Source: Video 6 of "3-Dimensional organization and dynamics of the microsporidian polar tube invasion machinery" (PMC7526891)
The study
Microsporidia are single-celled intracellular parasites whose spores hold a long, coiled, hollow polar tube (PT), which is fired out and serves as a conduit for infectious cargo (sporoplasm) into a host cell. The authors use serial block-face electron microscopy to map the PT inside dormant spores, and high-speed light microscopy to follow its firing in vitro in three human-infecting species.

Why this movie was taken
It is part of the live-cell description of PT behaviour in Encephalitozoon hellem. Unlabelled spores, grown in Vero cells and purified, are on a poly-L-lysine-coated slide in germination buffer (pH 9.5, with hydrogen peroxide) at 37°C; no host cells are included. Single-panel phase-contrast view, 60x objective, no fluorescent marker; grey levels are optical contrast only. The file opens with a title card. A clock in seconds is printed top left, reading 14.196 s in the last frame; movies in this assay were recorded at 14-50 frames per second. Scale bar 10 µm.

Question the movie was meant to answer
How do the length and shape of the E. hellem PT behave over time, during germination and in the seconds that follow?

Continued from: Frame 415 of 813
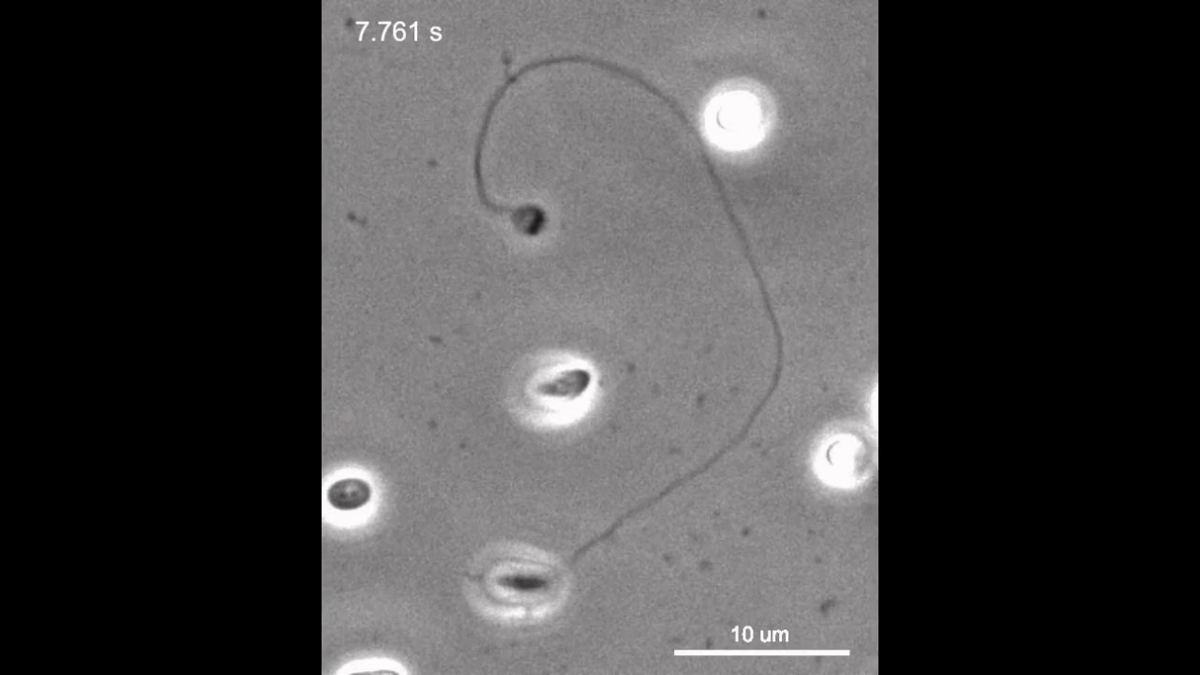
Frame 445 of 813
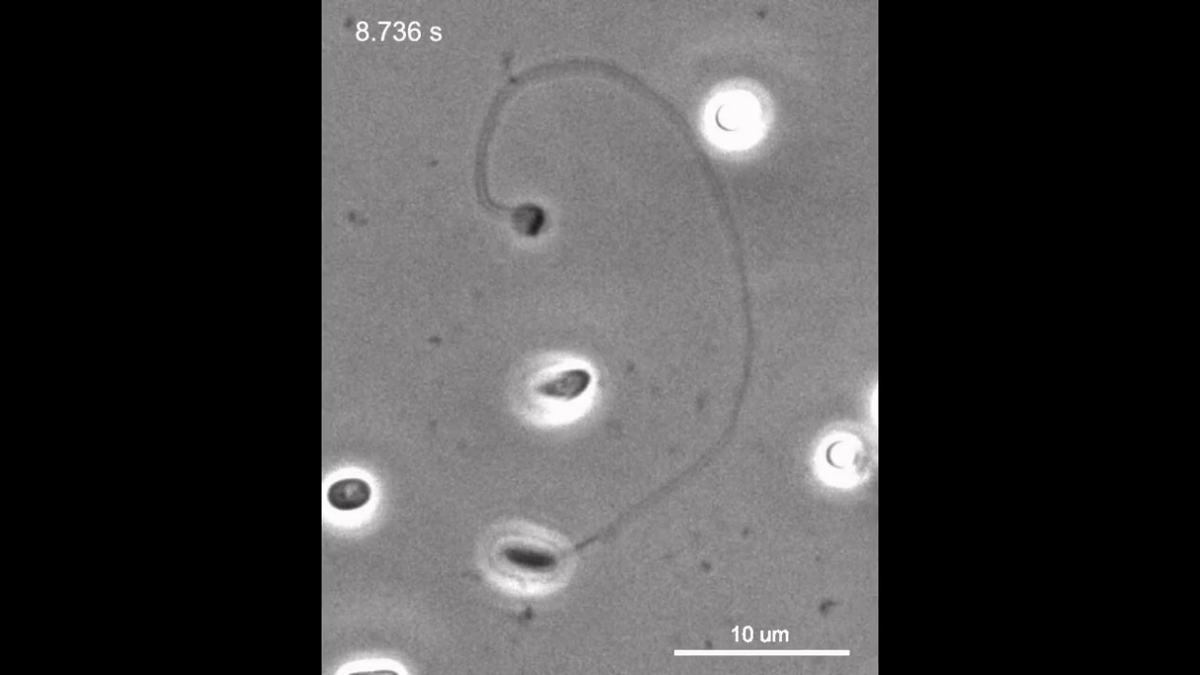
The PT now shortens faster, partly in steps as contacts with the glass give way. The traced length falls by nearly 3 µm in one second, about six times the earlier rate, and its large free bend moves inward by about 1.7 µm, nearly all after 8.19 s. At 8.19 s that bend has sharpened to a corner between straighter stretches; within 0.16 s it lets go and about 0.7 µm of length goes with it, as if a local contact had been holding tension.

The emptied spore creeps about 0.4 µm toward the tube's side by 8.35 s. It then loses contrast at about 8.5 s as if tilting or lifting, and moves roughly another micrometre. Probably its weak hold on the glass gave way too, so shortening may not be as uniform as it first looked; loose adhesion resisted it after all.

The tube also becomes broader and fainter along its whole length from about 7.8 s, ending with two faint edges. The neighbouring spores change sharpness over the same interval, so this is mainly a change of focus rather than a wall that widens as it shortens. The sporoplasm stays fixed at the tip, with no cargo release visible.

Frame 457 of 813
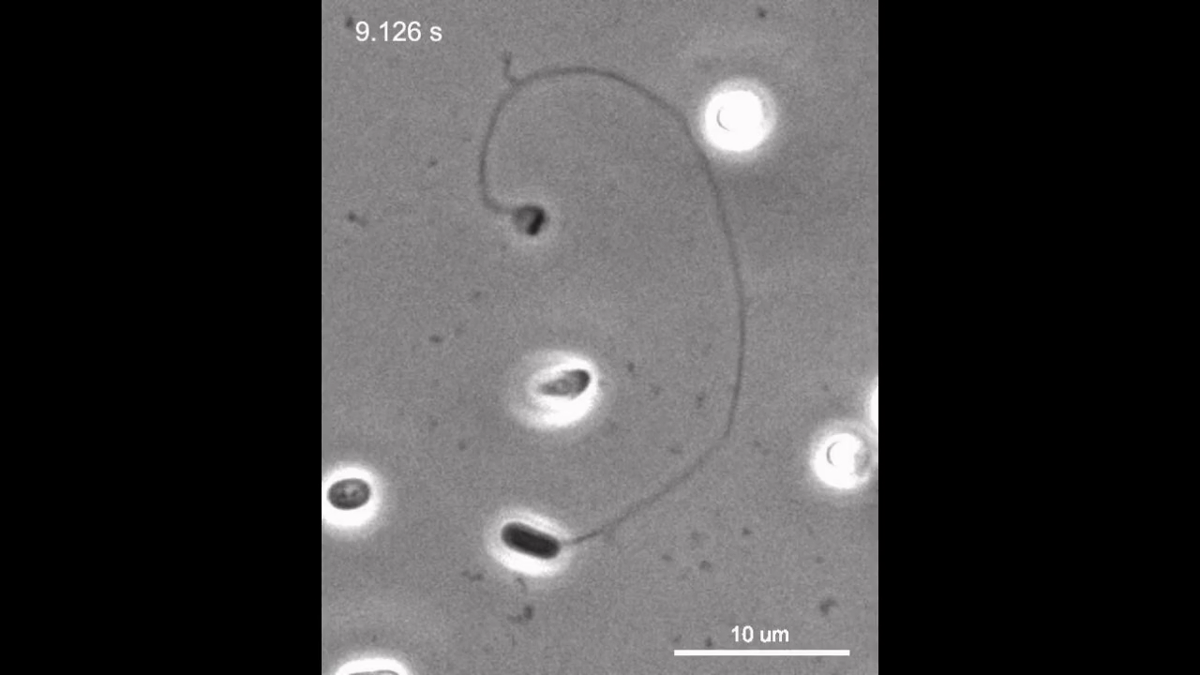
The PT keeps shortening, by about 1.4 µm, and straightening, drawing the emptied spore sideways by about 1 µm, with roughly three quarters of that in the last 0.16 s. The bend beyond the spore moves inward by another 0.5 µm or so, but the tube keeps a corner partway back toward the spore while the stretches either side straighten. This suggests tension between local contacts with the glass, and the late jump fits a weak hold on the spore slipping, as before.

The tube returns to a nearly single thin line along its length as the neighbouring spores return toward their earlier sharpness, which confirms that its broader look came mainly from focus.

The spore switches abruptly to a crisp dark rod about 3.3 µm long by 9.126 s. Such quick recovery fits an intact shell settling or rolling back into focus, and weakens the buckling idea. The sporoplasm stays fixed at the tip, unreleased.

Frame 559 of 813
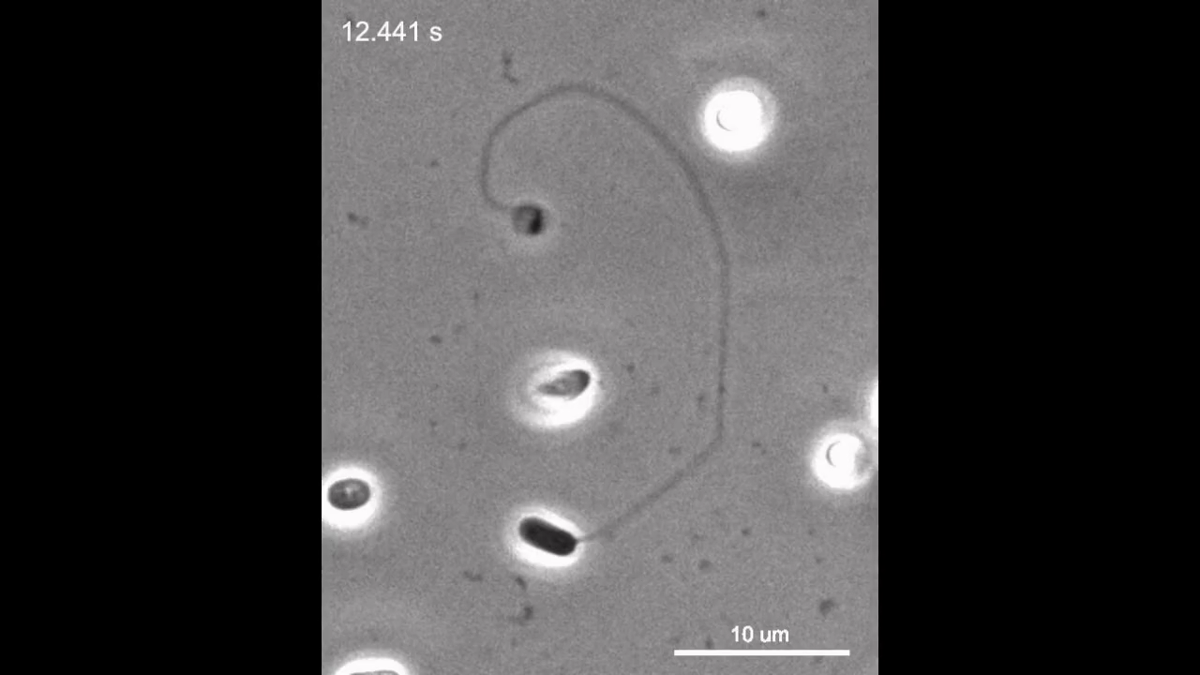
The PT is still shortening, and it now pulls away from contacts that had held its distal arch. The traced length falls from about 49-50 to 45 µm in 3.3 s, roughly 1.3 µm/s. The stretch beside the neighbouring spore moves clear of it by about 1 µm. Between 10.2 and 11.3 s the arch also leaves the attached particle, which stays behind, and ends up to about 1.8 µm inside it. This supports the earlier idea of weak contact points under tension.

The emptied spore moves about 1 µm toward its tube, roughly two thirds of it in the first 0.9 s, while its outline blurs again as if lifting or tilting before turning crisp at about 10 s. The proximal bend sharpens into a corner between straighter stretches, probably because a remaining contact holds it.

The sporoplasm does not move from the tip, so shortening needs no cargo release. Gradual wall contraction still fits best, though tube drawing back into the spore cannot be excluded. The arch looks broader again while neighbouring spores keep their sharpness, so it has probably lifted off the glass after detaching.

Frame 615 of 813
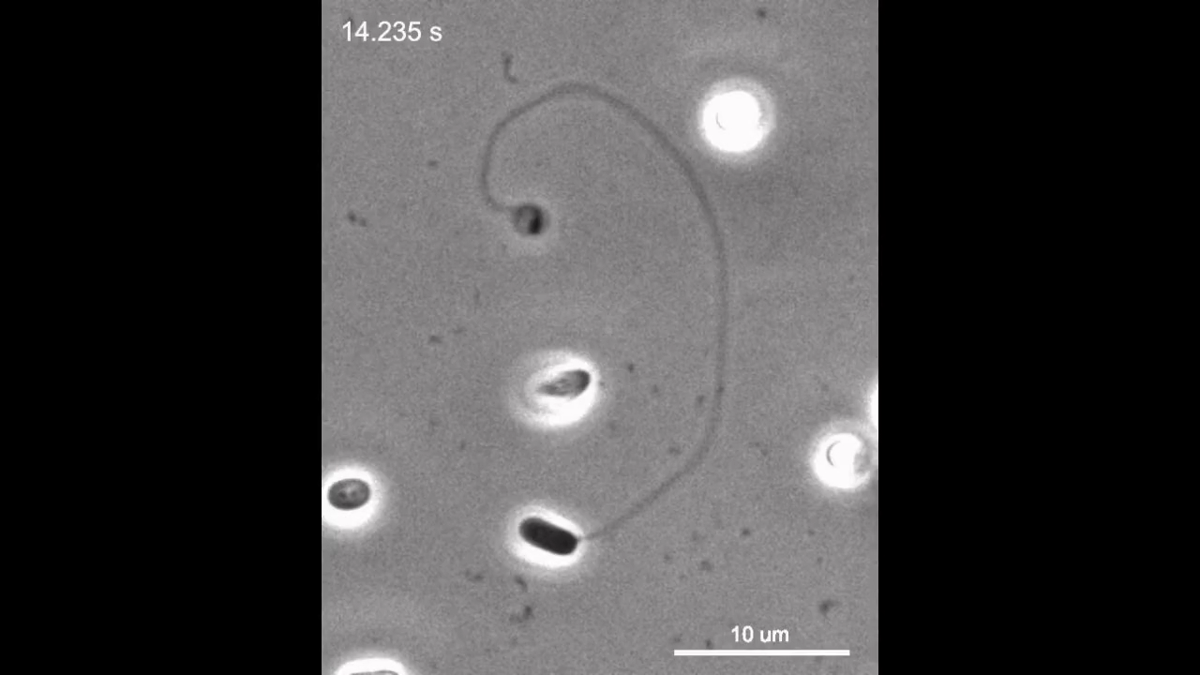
The PT has nearly stopped shortening, and its last sharp corner has let go. Between 12.44 and 12.75 s the corner beyond the fired spore gives way and moves inward by roughly 0.4 µm, leaving a smooth curve, as expected if a remaining contact with the glass had been holding it there. Cutting that corner costs only a few tenths of a micrometre, so the tube stays near 45 µm, and little further movement is clear after about 13 s. The earlier rate would have removed over 2 µm.

The freed stretch rounds rather than pulling straight, and the spore and sporoplasm stay put. Tension is therefore probably low now, with the tube's bending stiffness setting its shape. The wall may have relaxed close to its resting length, although contacts still holding the distal arch could also stall it.

The proximal tube now looks broader too, probably through lifting or defocus. The sporoplasm remains attached at the tip.

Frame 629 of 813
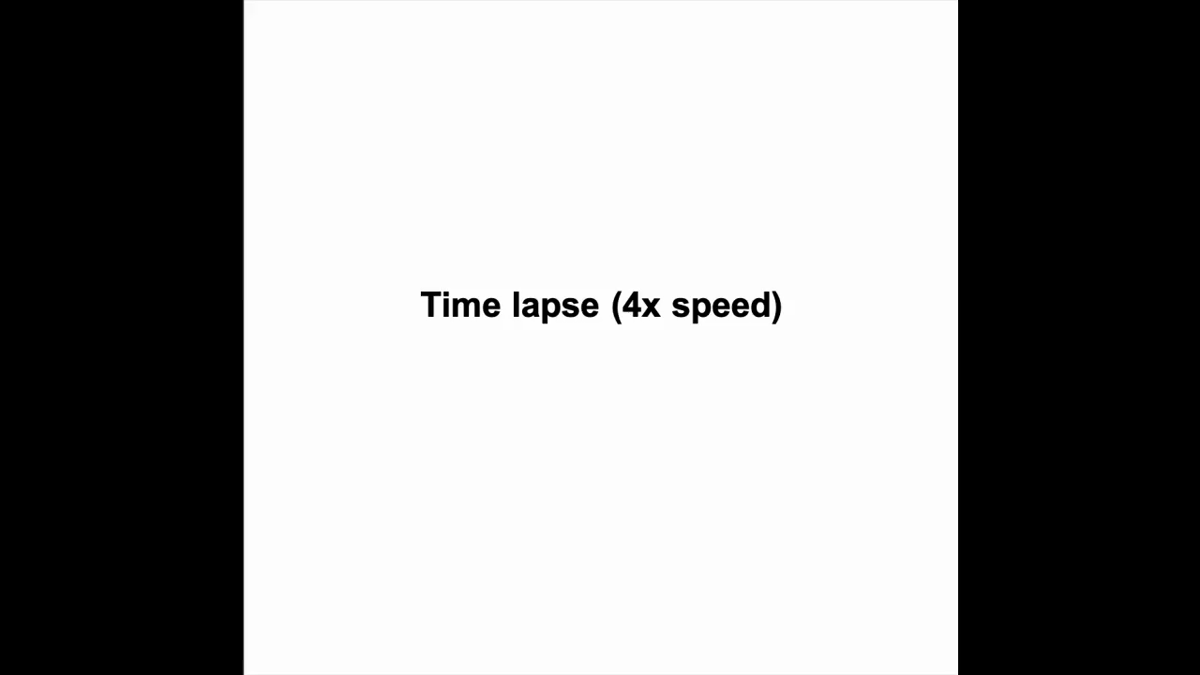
The living system cannot be seen here: a card announcing fourfold playback replaces the spores, so there is no new evidence about the PT after 14.235 s. The last view showed a tube of about 45 µm, down from nearly 60 µm near the end of firing, with the emptied spore at one end and the unreleased sporoplasm at the other. Whether the PT stays at that length, shortens further or lets go of its cargo later remains unknown.

What follows is probably the same germination sped up, in which case it is not a second, independent example. Speeds must be read from the printed clock, because slow shortening will look misleadingly like elastic recoil. Faster playback could still help by showing whether the PT contracts steadily along its length or mainly in steps as contacts with the glass give way, and whether the sporoplasm stays fixed throughout.

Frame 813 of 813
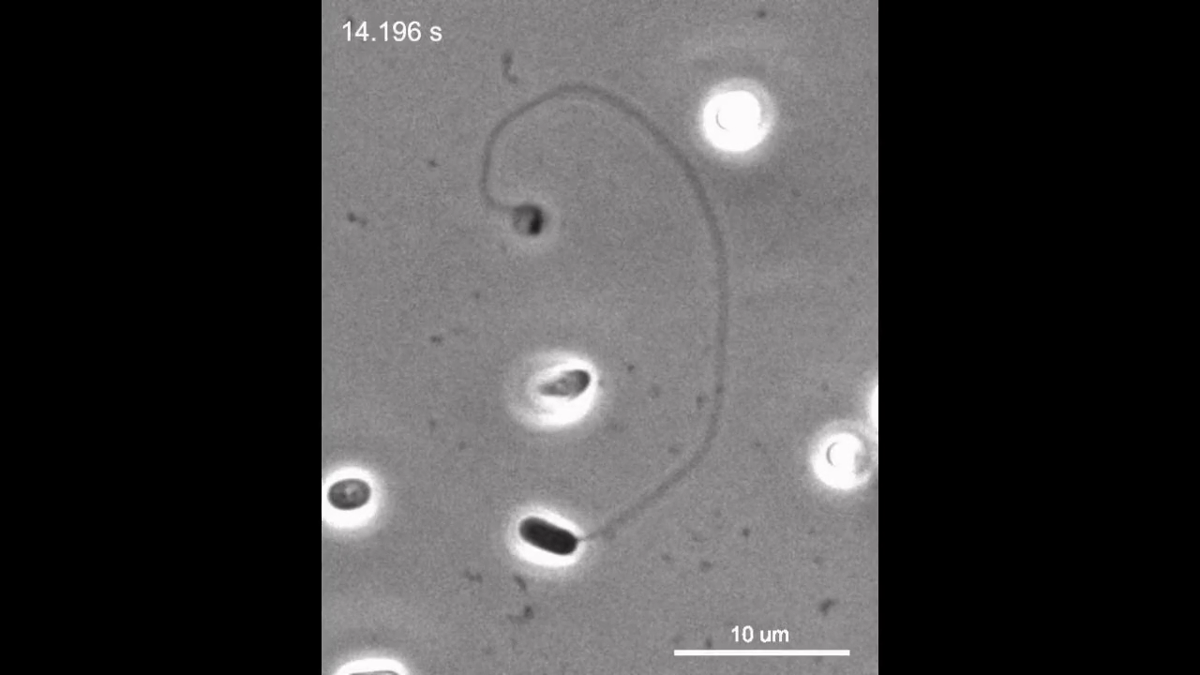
The PT finishes about a quarter shorter than at its greatest length, but this replay is the same germination: the spore, tube and sporoplasm match the earlier view and the clock goes no further. It therefore confirms the measurements rather than repeating the experiment.

Between 10.023 and 14.196 s the tube goes from about 47-48 to 45 µm. It leaves the particle at its distal arch, rounds off its proximal corner and draws the emptied spore about half a micrometre toward it. The sporoplasm stays put, so it is the better-anchored end and the spore the one reeled in. The freed tube looks broader while the sporoplasm, the neighbouring spores and many specks stay sharp, which suits local lifting from the glass, though real widening is not excluded.

So the PT is flexible and extensible: fired in about a second, it recoiled quickly as the sporoplasm emerged and then shortened much more slowly over many seconds, probably by wall relaxation and in part as contacts let go. The sporoplasm is still attached, and no neighbouring spore shows a PT.

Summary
The *E. hellem* spore stores its polar tube (PT) coiled inside, and in microsporidia generally internal pressure is thought to fire it, turning it inside out as it emerges. Here one spore had no visible tube at clock zero, about 6 µm by 0.078 s, 17 µm by 0.156 s and nearly 60 µm by 0.858 s, peaking near 180 µm/s and then slowing almost to a stop at about 60.5 µm by 0.975 s. Older segments stayed almost still while the tip advanced, which fits eversion at the tip. The spore lost its refractility as its contents left. At 1.053 s a body 1.3 µm across, almost certainly the sporoplasm, sat at the tip, and it rounded up and grew to about 1.8 µm over the next seconds.

The tube recoiled and paled as the sporoplasm emerged, to a visible length of about 56 µm by 1.131 s. It then shortened slowly until about 8 s, faster from 8 to 9.5 s, and more slowly again to 12.75 s, often as contacts with the glass gave way. It straightened between contacts, left an attached particle, rounded its last corner and pulled the emptied spore along. Near 13 s it stalled at about 45 µm. The sporoplasm stayed attached throughout, and no neighbour fired.

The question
This movie answers clearly for one PT, but only partly for the species and not for mechanism. The PT fires within about a second along a wavy, hooked path (frames 179-207), then shortens in two phases: a quick recoil with cargo emergence (frames 207-211) and a slow, stepwise loss over the following seconds. The best-supported loss is the slow one, from about 56.4 µm at 1.443 s to 45 µm at 14.235 s, roughly 20% (frames 221, 313, 457, 559, 615). Counting the recoil, the loss from the greatest length is about a quarter, but this is less certain: at least 1 µm of the recoil is real, while up to 3 µm of the hooked end may only be hidden by the sporoplasm. Lengths are also flat projections, so lifting or tilting could exaggerate the loss. The fourfold replay is the same event. In *Vairimorpha necatrix* the tube likewise shortens after cargo emerges, and empty tubes are narrower with thicker walls (PMC10931468). In the one incomplete *E. hellem* germination filmed in the same study, no sporoplasm emerged and the tube showed no comparable shortening by 4.3 s. That links shortening to cargo exit but does not prove it. Wall relaxation and withdrawal into the spore both remain possible.

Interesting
1. The shortening PT reels in the spore, not the cargo: between 4.446 and 14.196 s the emptied spore moves about 3 µm while the sporoplasm stays fixed. The tube probably carries real tension, and adhesion decides which end moves. I am fairly confident of the tension. Repeat on non-stick glass, or hold the spore in an optical trap and measure the force.

2. The sporoplasm nearly doubles in projected area in about 1.5 s and becomes lopsided early: evenly dark at 1.1-1.3 s, it is paler on the tube side and darker on the far side by 1.8 s and stays so. Its contents may be reorganising after the squeeze, or it may be taking up water, spreading or rotating. In *Nosema bombycis* the new sporoplasm also sticks to the tube tip, is irregular at first and enlarges over minutes, with the nuclei near one edge (PMC10865828). My confidence in any one cause is low. Label nuclei and membrane and image in three dimensions.

3. The PT looks broader at the end, with two faint edges, while neighbouring spores and many specks remain as sharp as before. A shortening wall could widen, but lifting from the glass is likelier, since an earlier broadening at 8-9 s came and went with focus. Fluorescent PT-protein labelling with focal stacks, or electron microscopy of tubes fixed at 2 and 15 s, would decide.

